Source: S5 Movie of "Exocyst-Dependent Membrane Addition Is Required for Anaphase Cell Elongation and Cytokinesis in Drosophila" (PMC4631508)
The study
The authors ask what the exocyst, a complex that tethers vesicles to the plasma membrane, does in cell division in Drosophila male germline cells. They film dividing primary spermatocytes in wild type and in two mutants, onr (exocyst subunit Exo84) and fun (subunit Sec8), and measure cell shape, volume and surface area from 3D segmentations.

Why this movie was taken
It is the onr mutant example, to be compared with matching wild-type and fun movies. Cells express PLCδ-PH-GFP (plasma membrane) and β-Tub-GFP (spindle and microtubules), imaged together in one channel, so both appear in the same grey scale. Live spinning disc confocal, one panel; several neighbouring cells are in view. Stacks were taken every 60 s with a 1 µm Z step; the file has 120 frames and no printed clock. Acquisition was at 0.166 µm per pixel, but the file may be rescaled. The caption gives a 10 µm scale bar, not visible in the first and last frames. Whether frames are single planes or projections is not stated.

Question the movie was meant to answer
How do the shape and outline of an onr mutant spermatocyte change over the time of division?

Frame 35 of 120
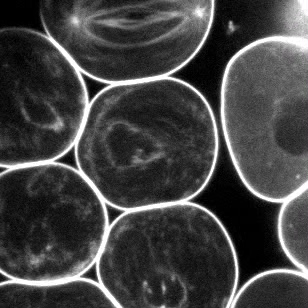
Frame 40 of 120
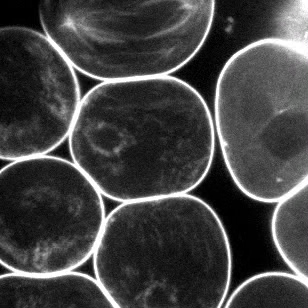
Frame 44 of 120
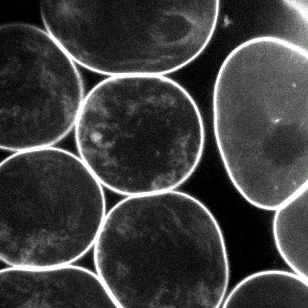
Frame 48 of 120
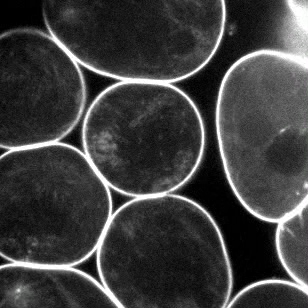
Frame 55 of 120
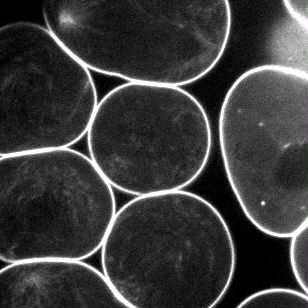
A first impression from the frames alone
Granular clouds collect toward opposite sides of the cortex as the spindle shells vanish, leaving a dark middle. Seen: in the lower early cell (frames 35-41), part of the upper early cell (38-41) and the central cell (41-48), the lens-shaped shell gives way to coarse, grainy rather than fibrous signal near the cortex. The middle of the cell is nearly empty. Weaker patches appear in the cell below (40-45). The order roughly follows the order of division entry, so it looks like a repeated stage rather than one focal shift. Inference: the grains could be tubulin among endoplasmic reticulum or mitochondria partitioned to the poles. They could also be PLCδ-PH-GFP on internal membranes that gather but do not fuse when exocyst function is low, at the time when extra surface is needed. The shared channel cannot separate these. In the central cell the clouds lie on roughly opposite sides, so its spindle may not point wholly out of the plane, which weakens the earlier explanation of its narrowing.

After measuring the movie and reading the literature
Grainy clumps and an empty cell middle
In three of five dividing fly sperm-forming cells lacking an exocyst subunit, grainy material is briefly seen near the cell edge while the middle goes dark; ordinary internal membranes and tubulin near the poles, with a weak bundle of fibres between the nuclei, are the likeliest but untested cause.

What the grains are cannot be decided from this movie: both labels share one channel, no z-stacks are supplied, and tilt-matched wild-type cells are too few.

What is seen is a brief stage in which the spindle shell shrinks to a ring round a reforming nucleus, clumped signal appears near the cell edge, and the middle darkens. Grains are clear by eye in 3 of 5 dividing onr cells and weak in one more. Of three cells that could be measured, the middle darkens in 3, texture becomes less fibrous in 2, and normalised texture rises in only 1. The lower-left cell's texture strength does not change and the cell below becomes smoother. The grains are not simply on opposite sides: the central cell has three groups and the lower-left cell is mainly one-sided. The central cell's core shrinks at frames 40-42, so focus or shape may contribute, but the left cells had entered the stage earlier.

The dark middle is easier to place. In one in-plane cell per genotype, wild-type midzone signal rises from 0.56 to 2.27 times polar signal while onr and fun stay below 0.85. Three of three wild-type cells with the midzone in view have dense bundles there. Against this, the fun full-width profile has no dim middle at frames 32-36 and low contrast later, and furrow narrowing itself concentrates the wild-type signal. The source paper already says that telophase central spindles are less dense in both mutants.

For the grains, ER-derived polar membranes with residual tubulin are the likeliest identity, about 60%, by inference. Normal spermatocyte ER sits there, and electron microscopy in the source paper shows these membranes enlarged and fragmented in onr. One of five wild-type cells shows weaker edge patches by eye, though my measurement did not separate them from earlier frames. The fun cell shows none clearly. Cut asters (18%) and unfused PIP2-marked carriers (12%) remain open.

The nearest work is the source paper itself; its Fig 4B'' appears to show this cell at the start of the stage. GOLPH3 mutants show live failure of midzone bundling. What is left is a live timing of grains in one onr movie. S4 Fig was not opened because the calls ran out.

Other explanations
1. Obliquely or tangentially cut asters and collapsing microtubules only: about 18%. For: grains are clearest in tilted cells and unclear in the in-plane ones; asters dim and later return. Against: clumped look and coherence drop in 2 of 3 cells. Untested without z-stacks.
2. PLCdelta-PH-GFP on internal carriers that gather but fail to fuse in onr: about 12%. For: exocyst role, EM membrane build-up. Against: patches in 1 wild-type cell, none clear in the fun cell, and grains fade within about 10 min. No separate colour.
3. Focus change or photodamage: about 10%. For: strong bleaching, core shrinkage at 40-42. Against: the cells enter the stage at different frames, asters re-form, correlation at 40-41 is not exceptional.
Mitochondria beside the spindle (review) cannot be separated from the best explanation here.

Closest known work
Nearest: PMC4631508 (source, passages and figures opened): same mutants, membrane accumulation and thin central spindles. Left as new: only the live timing and placing of grains in this one movie.
PMC4554919 (passages opened): ER in normal spermatocytes at poles and spindle envelope through telophase; similar place and stage, but with an ER marker and no exocyst mutant.
PMC4006750 (passages opened): GOLPH3 mutants, live EGFP-tubulin, midzone microtubules fail to bundle and cells fail to constrict; closest to the dark middle, different gene.
PMC6713755 (passages opened): astral and parafusorial ER; no exocyst mutant.
PMC11050551 (passages opened): COPII foci around sister nuclei at telophase; different marker.
PMC8870657 (passages opened): review of parafusorial membranes and mitochondria along the spindle.

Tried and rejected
Watershed segmentation leaked in the upper-left and top cells and carried membrane signal; replaced by a membrane-excluded core, which fails for the lower-left cell at 68 and many later frames, and for the cell below at 78-80. Nuclear-opening times were too crude for intervals. Grain amount in wild type against onr (bright fraction 0.04-0.115 against 0.15-0.23) is not used as proof: display, bleaching and tilt differ, wild-type ellipses were hand-drawn, and the measure did not pick out the wild-type patches seen by eye. I first thought the empty midzone contradicted the paper's 'normal central spindle'; a check shows the paper reports less dense ones.

